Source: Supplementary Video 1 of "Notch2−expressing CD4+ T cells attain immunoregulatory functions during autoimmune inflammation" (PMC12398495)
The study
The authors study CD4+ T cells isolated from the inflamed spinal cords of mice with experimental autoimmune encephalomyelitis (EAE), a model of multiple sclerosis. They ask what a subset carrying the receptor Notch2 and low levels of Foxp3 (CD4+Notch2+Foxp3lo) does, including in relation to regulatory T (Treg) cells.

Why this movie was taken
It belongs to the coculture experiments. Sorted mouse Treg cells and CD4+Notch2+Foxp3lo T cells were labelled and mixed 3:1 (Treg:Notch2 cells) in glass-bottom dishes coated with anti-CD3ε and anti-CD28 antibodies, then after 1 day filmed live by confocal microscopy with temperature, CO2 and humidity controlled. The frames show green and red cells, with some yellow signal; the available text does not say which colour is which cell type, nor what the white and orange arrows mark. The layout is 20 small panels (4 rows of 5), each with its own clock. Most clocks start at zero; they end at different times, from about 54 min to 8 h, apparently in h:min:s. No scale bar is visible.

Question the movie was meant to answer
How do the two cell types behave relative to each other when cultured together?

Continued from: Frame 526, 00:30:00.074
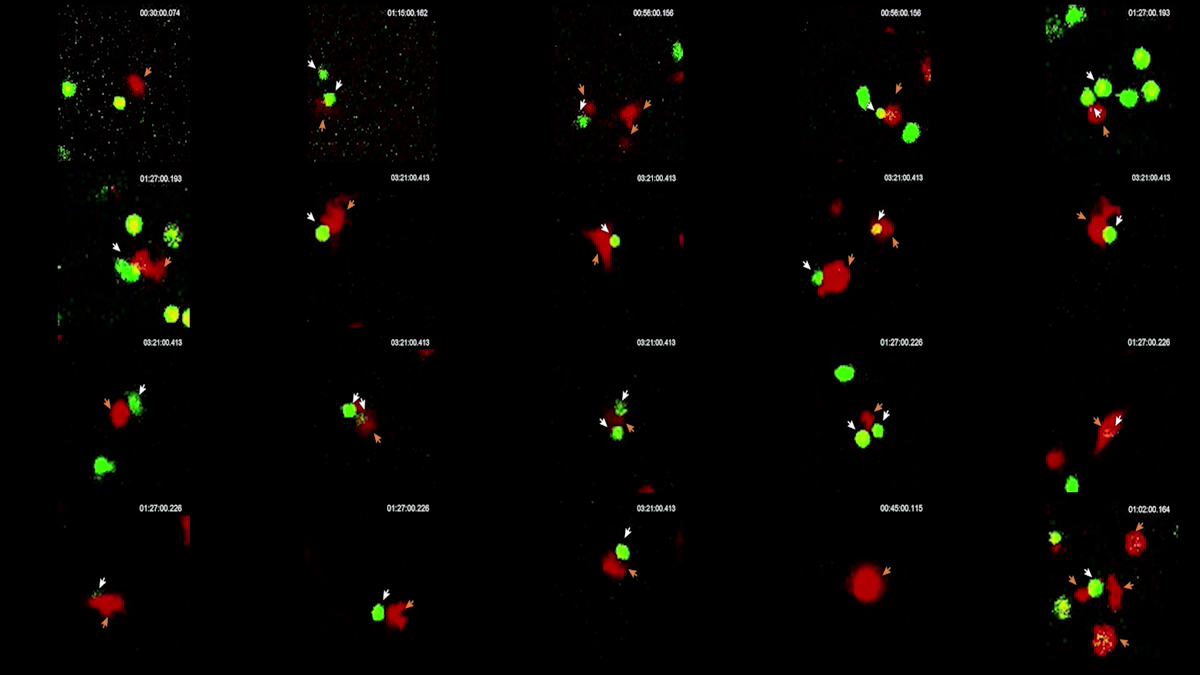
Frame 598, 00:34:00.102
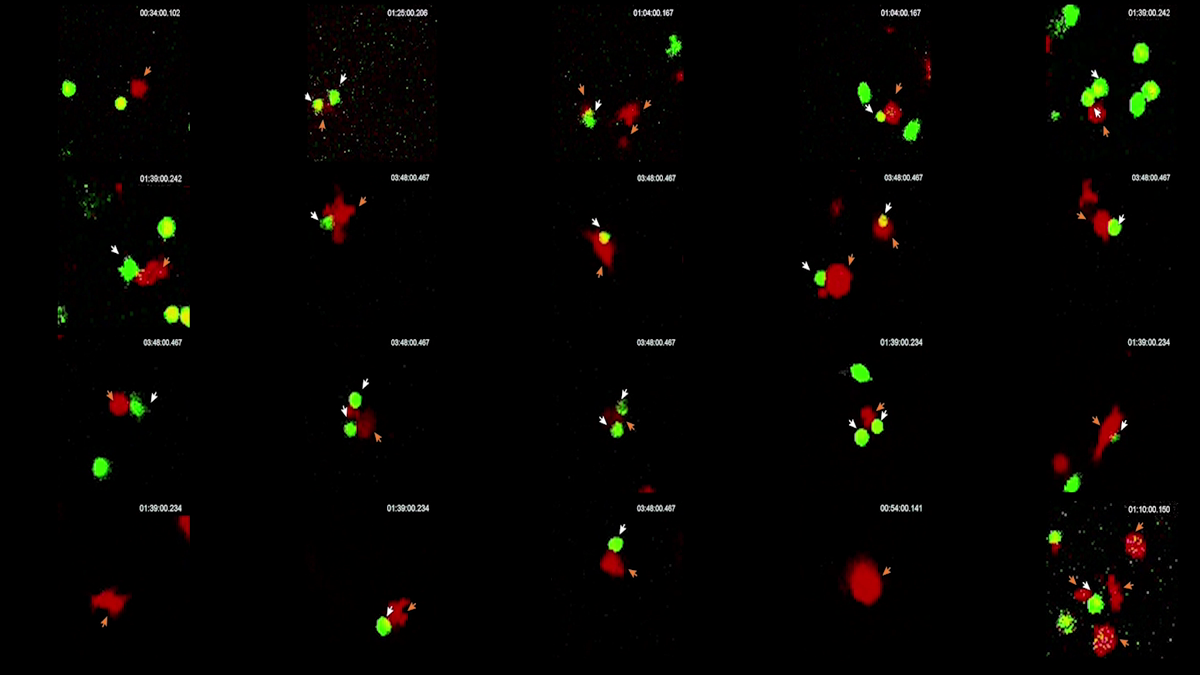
The small cells are mostly surviving deep contact, and the best remnant has recovered. The companion that stayed speckled over a shared partner is only a dim patch at 3 h 30 min, but brightens through 3 h 39 min and is round and compact outside by 3 h 48 min, so its persistence did not mean digestion. The specks on the elongated large cell have likewise become a small body at its edge by 1 h 39 min. Both fit crawling over or under the partner and back into focus.

One case runs the other way: the trace on the spread large cell is gone by about 1 h 33 min and does not return by 1 h 39 min. Death, uptake or escape out of focus all remain possible.

Engagement continues. The newcomer touches the paired small cell by 1 h 17 min, then slips past it to the large partner's other side, becoming more mixed-label. Another small cell moves from its partner's flank into its outline, compact and mixed. The irregular small cell stretches and rounds up without letting go, suggesting a firmly anchored contact.

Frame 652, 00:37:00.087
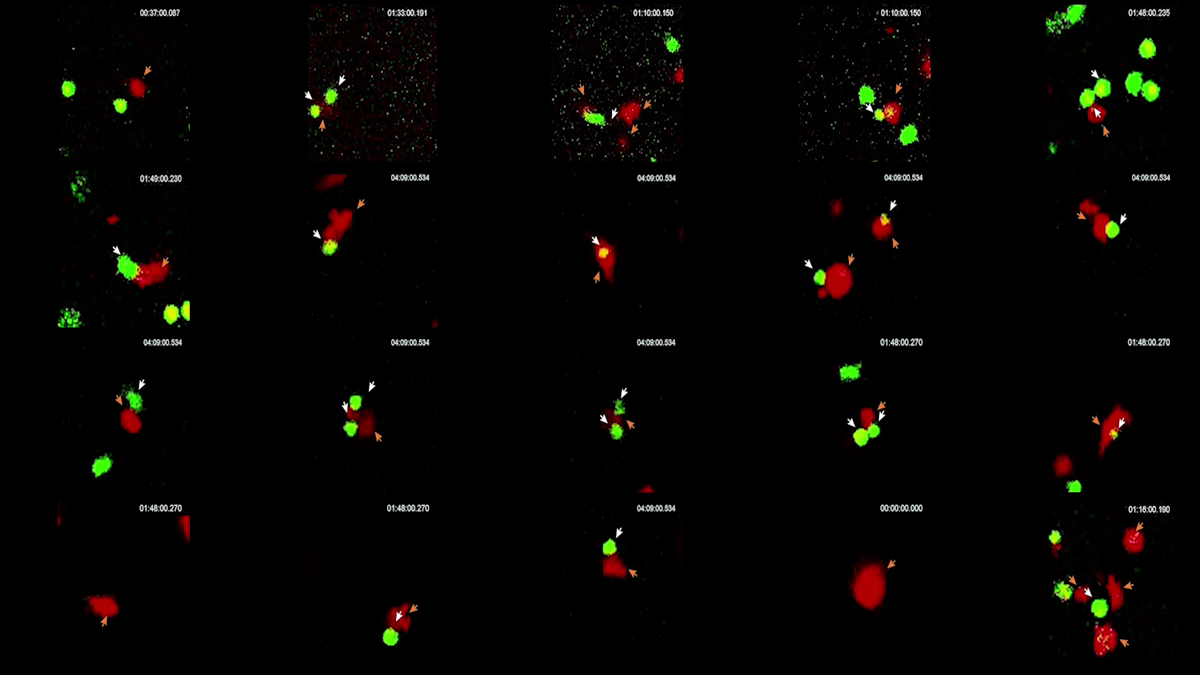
Both populations remain engaged, and partners reposition on each other rather than simply sticking. One small cell stretches away from a small partner toward a neighbouring large cell by 1 h 10 min, as if probing a second contact. In another pair the large cell repeatedly swings about a quarter-turn around its speckled small partner between 3 h 48 min and 4 h 09 min while the small cell shifts less, so the large cells are motile partners too. Two small cells that flanked a shared partner now touch each other. One half-hidden small cell is round and outside by 3 h 51 min, then stays on while its partner extends and retracts, which suggests adhesion that tolerates cortical remodelling.

Overlap deepens elsewhere. One mixed-label cell, at its partner's edge at 3 h 48 min, is small and ringed by partner signal at 4 h 09 min, and the body on the elongated large cell has moved back into its outline. Internalisation is possible, but earlier recoveries keep crawling above or below plausible. The trace missing from the spread cell returns as faint specks at 1 h 42 min and a distinct speckled body beside it at 1 h 45 min, then is lost again at 1 h 48 min, which argues against death as its explanation.

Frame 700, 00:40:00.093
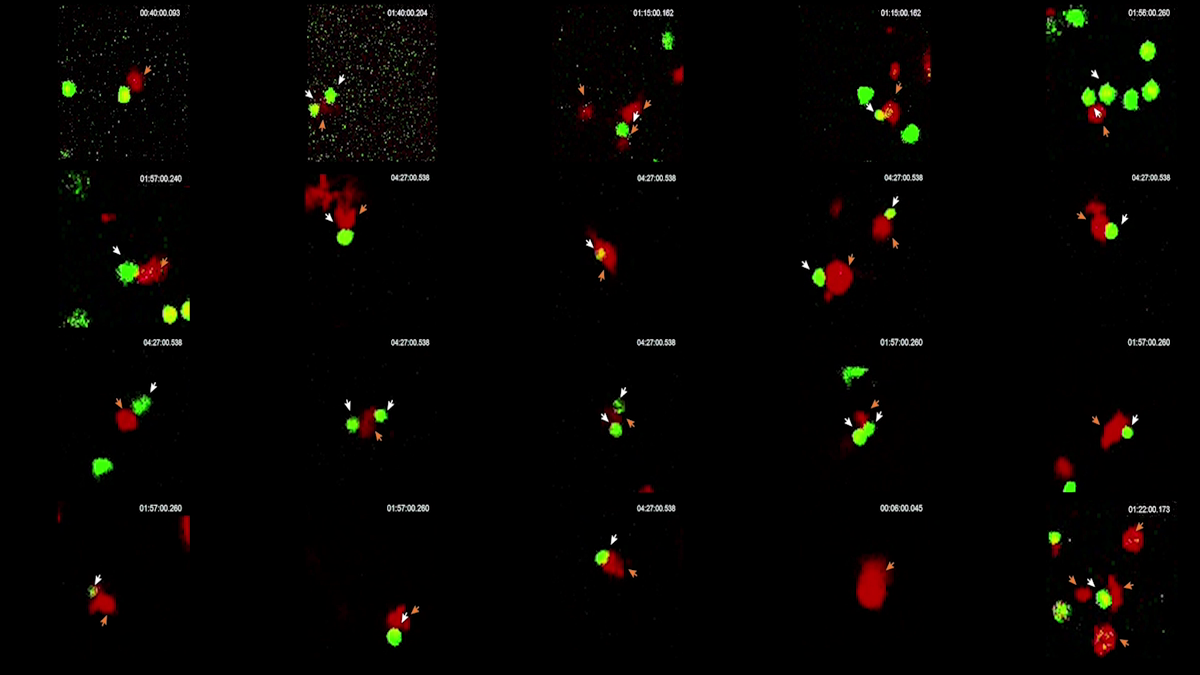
The small cells are again surviving deep contact, and the best candidates for loss have recovered. On the spread partner, the trace I twice called lost is a speckled cell at the partner's edge from about 1 h 51 to 1 h 57 min, so death or completed uptake now looks unlikely. The speck inside the elongated cell is compact and outside by 1 h 57 min, and the mixed-label body ringed by its partner at 4 h 09 min lies nearer the edge at 4 h 27 min. Crawling over or under the partner still fits best, though transient entry and release is not excluded.

Contacts also turn over. The small cell that was probing a second partner lets go of the first and sits against the large cell by 1 h 15 min, suggesting active transfer between partners. A lone one touches a large cell by 40 min. In the speckled pair, the large cell flips to the opposite side of its small partner at 4 h 18 min and back by 4 h 21 min, while the small cell barely moves. They do not visibly detach, so this adhesion is mobile and the large cell can be the one that travels.

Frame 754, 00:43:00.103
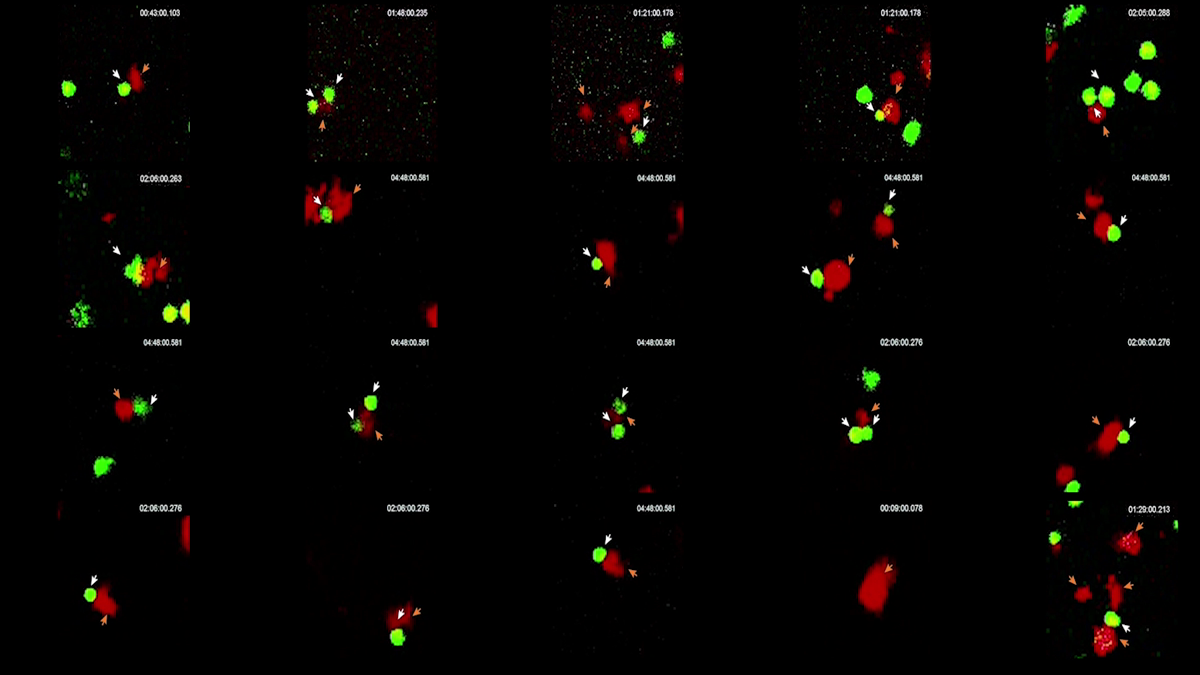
The small cells are again emerging intact from deep contact while others switch partners. The strongest remaining candidate for loss, the trace on the spread large cell, is round, bright and outside by 2 h 06 min, so I now drop death or digestion there. The mixed-label body inside a partner's outline at 4 h 27 min is likewise compact at its edge by 4 h 48 min, and another that turns mixed around 4 h 39 min is outside again by 4 h 48 min. Crawling over or under the partner explains all three; transient entry and release is less likely but not excluded.

Active search continues: one small cell leaves the gap between two large cells and docks on a third by 1 h 29 min. The irregular small cell stretches, then flattens against its partner with a broader mixed-label interface at 2 h 06 min, perhaps an enlarged contact allowing membrane exchange.

New deep contacts also begin. One small cell turns dim and speckled in a cleft between large-cell lobes by 4 h 48 min, and one of two sharing a partner also dims, too recently to call damage.

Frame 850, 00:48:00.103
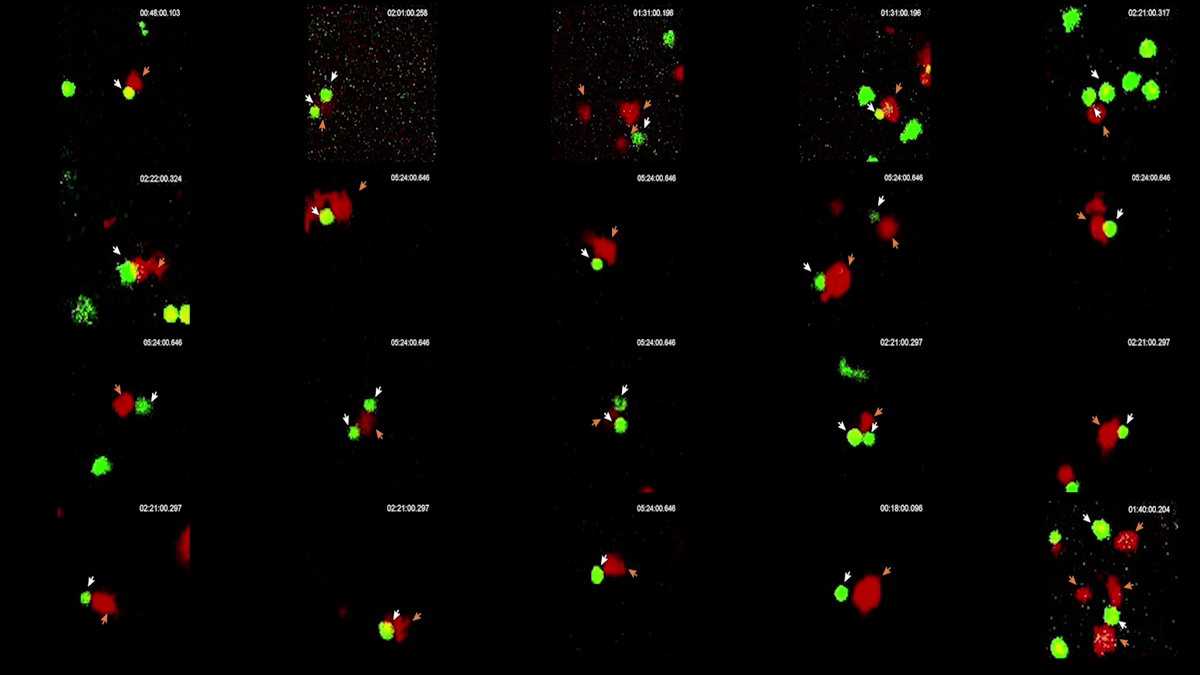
The small cells continue to survive deep contact while recruitment goes on. The two that had just dimmed at 4 h 48 min, one in the cleft between large-cell lobes and one on a shared partner, are both compact and bright by 5 h 24 min. Another nearly vanishes over its partner at 2 h 09 min and returns by 2 h 15 min. Movement through the focal plane explains these better than digestion.

A new small cell migrates toward a large cell from 1 h 34 min and reaches its edge by about 1 h 40 min. The one that docked on a third partner slips back between its former neighbours at 1 h 32 min, then returns, so its adhesion is reversible. The arrival at 12 to 15 min probably replays one noted earlier, because that panel's clock has restarted.

One small cell fades to faint specks beside its partner at 5 h 24 min; loss of focus or damage could explain this. Some large cells carry persistent bright puncta, possibly acquired material or their own dye-filled vesicles.

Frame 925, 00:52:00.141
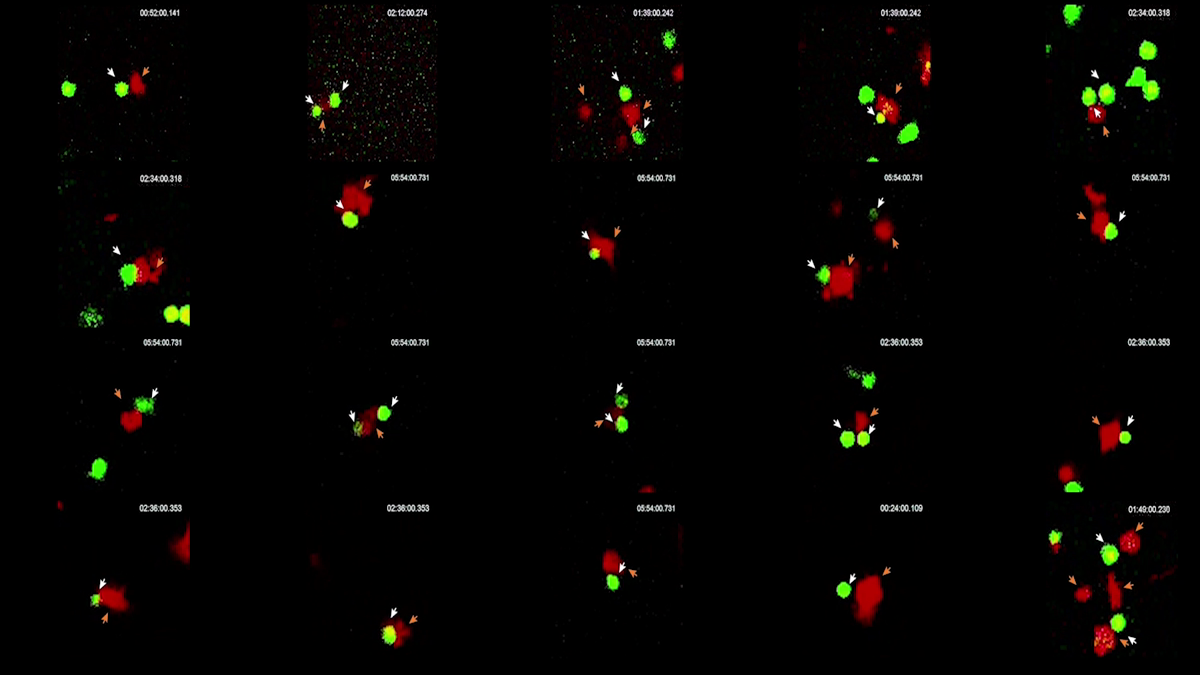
The two populations keep recruiting new contacts while existing pairs rearrange without separating. A small cell enters beside a large one at about 1 h 35 min and reaches its edge by 1 h 39 min, fast enough for active crawling. Another leaves the space between large cells and settles against a third by 1 h 49 min. In one pair the small cell slides around its partner through this interval, completing a half-turn begun about 4 h 15 min and reaching the opposite face by 5 h 33 min, which suggests adhesion that can slide. Not every encounter holds: a small body passes a paired large cell at 5 h 30 min and is well clear by 5 h 33 min.

New deep contacts form too. One small cell shrinks to a mixed-label body within its partner's outline at 5 h 54 min as the partner becomes angular, and another turns dim and speckled over its own partner. Partial wrapping is possible, but past recoveries favour overlap. The cell faint at 5 h 24 min is bright and round at 5 h 27 min, partly so again at 5 h 36 to 5 h 39 min, and dim once more at 5 h 54 min beside its partner. That flicker fits movement through the focal plane and not damage.

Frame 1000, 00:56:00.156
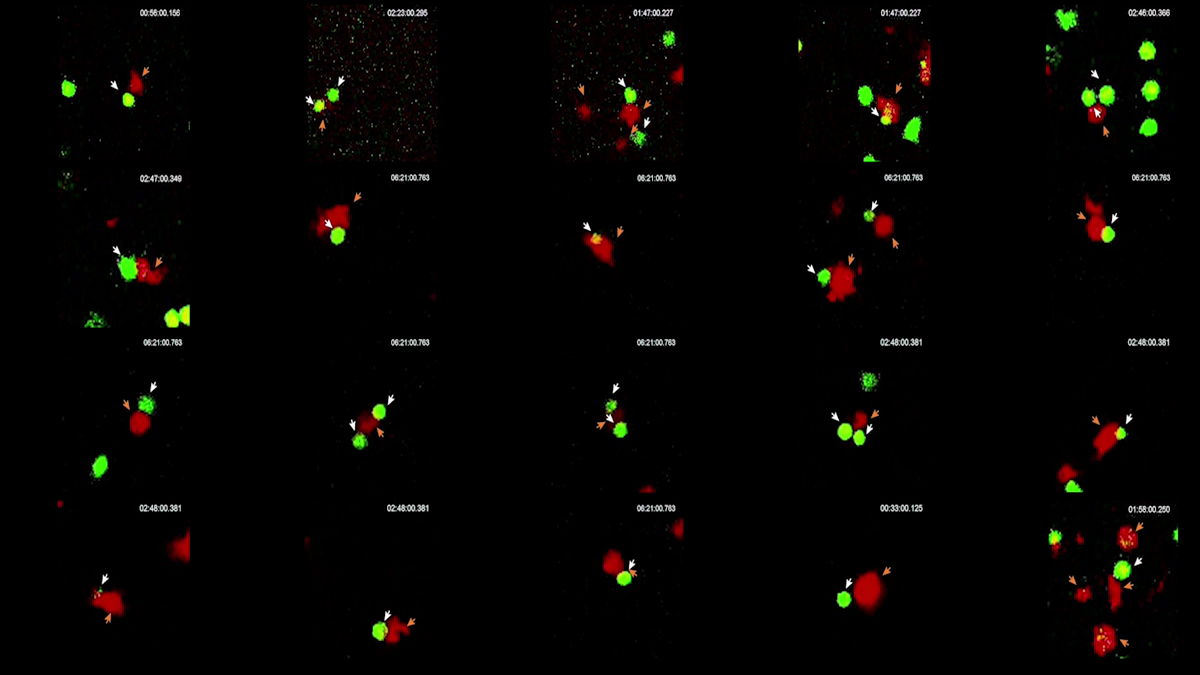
The small cells are still sliding over their partners and switching between them, and several again emerge intact. One turns mixed and speckled at 5 h 57 min and again at 6 h 12 min, each time compact and outside minutes later; another, speckled at 5 h 54 min, is round beyond its partner's edge by 6 h 21 min. Movement through the focal plane explains this better than digestion. In a third pair it is mainly the large cell that swings around its small partner and back without visibly detaching. The cell that flickered beside its partner from 5 h 24 min is bright again against it by 6 h 21 min.

Adhesion also ends. The small cell that settled on a third partner by 1 h 49 min detaches and leaves the panel by 1 h 58 min. The visitor that touched the uppermost large cell of the same group at about 1 h 42 min has let go by 1 h 51 min and crawled toward the elongated cell in the middle.

The body within the angular partner stays small and mixed for 27 min, and another cell dwindles to specks by 2 h 48 min. Partial uptake is possible there, but so is burial.

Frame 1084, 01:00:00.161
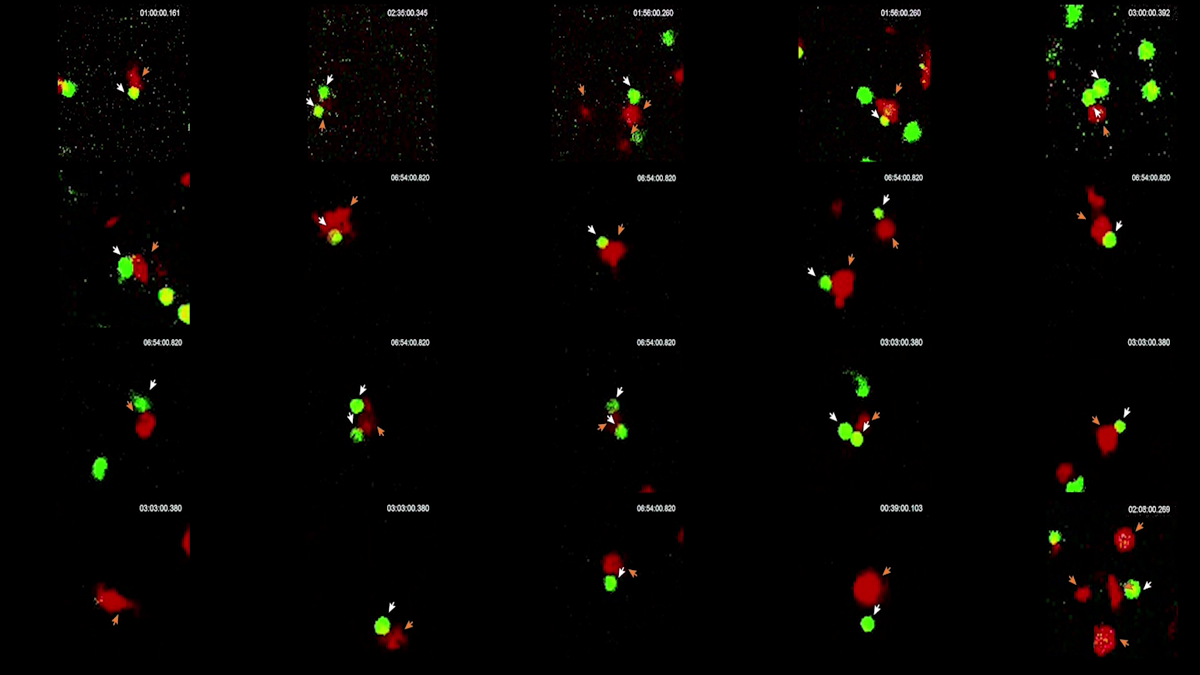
The small cells keep circling their partners and mostly survive deep contact. The mixed-label body within the angular partner is already at its edge by 6 h 27 min and is round and bright outside by 6 h 54 min, so I drop uptake there; crawling over or under fits better.

The cell that had dwindled to specks by 2 h 48 min flickers rather than vanishing: only traces remain at 2 h 51 to 2 h 54 min, a distinct small body sits beside the large cell at 2 h 57 min, and specks remain at its edge at 3 h 03 min. Damage is possible, but repeated passage through the focus fits better than death or uptake.

Adhesion stays mobile. One small cell shifts from the end of an elongated cell to its flank by 2 h 08 min, and two that sat on opposite sides of a shared partner lie together on one side by 6 h 54 min. The irregular small cell stays beside its partner but its mixed-label interface has almost disappeared by about 2 h 50 to 3 h, so much of that double label was probably overlap and not lasting membrane transfer. Another small cell, previously outside, now overlaps its partner with mixed label, perhaps beginning a new deep contact. The movement around a round large cell at 33 to 39 min repeats footage shown earlier, so it adds no new event.

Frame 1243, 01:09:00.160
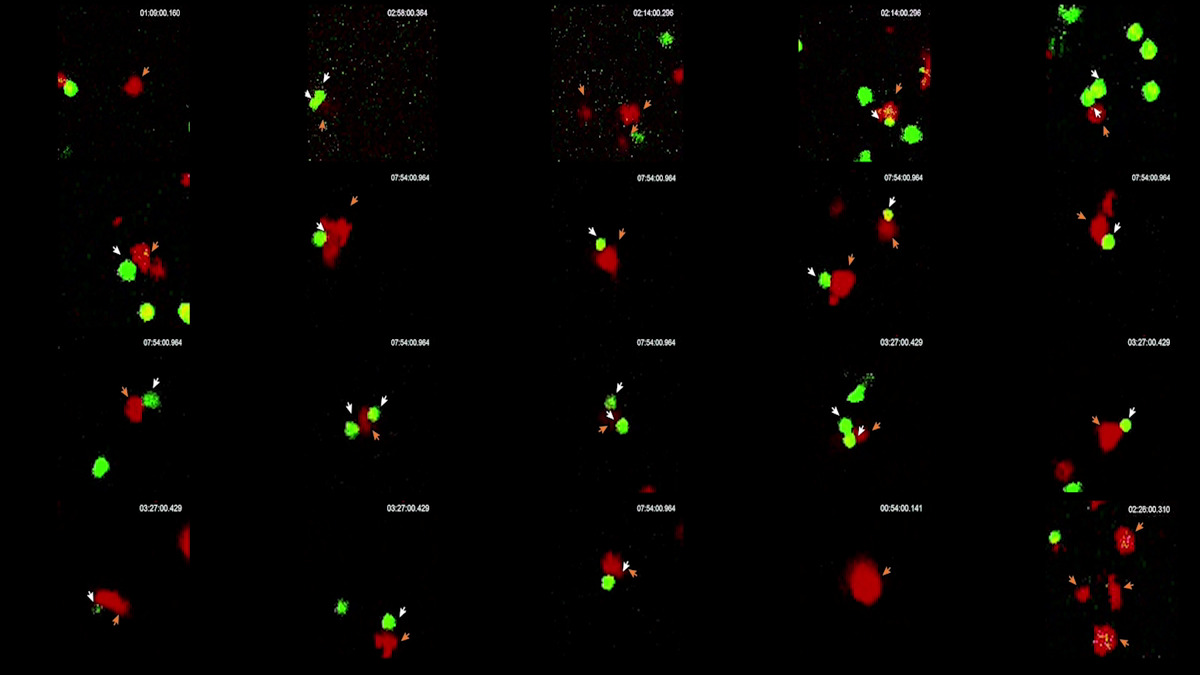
Release is now prominent: several small cells let go of large partners and leave intact. One keeps strong mixed label while attached until about 1 h 04 min, detaches by 1 h 06 min and crawls out of view by 1 h 09 min. Its mixed signal drops once free, so overlap explains the peak. However, it already carried mixed signal while alone, before touching this partner, so this contact cannot be the source of all of it. Another slips off the elongated member of a three-cell group at about 2 h 11 min and is gone by 2 h 24 min. A third, docked on a large cell since about 1 h 40 min, slides around its side and off by 2 h 05 min and exits by about 2 h 12 min, an attachment of some 20 min. Its large partner keeps another small cell.

Contacts that persist remain mobile. Two small cells together on a shared partner are on opposite sides by 7 h 24 min, and one speckled over its partner at 7 h 33 to 7 h 45 min is compact outside by 7 h 54 min.

The flickering cell is a speckled body at its partner's edge from 3 h 06 to 3 h 15 min, then only specks to 3 h 24 min. It is not lost, though damage remains possible.

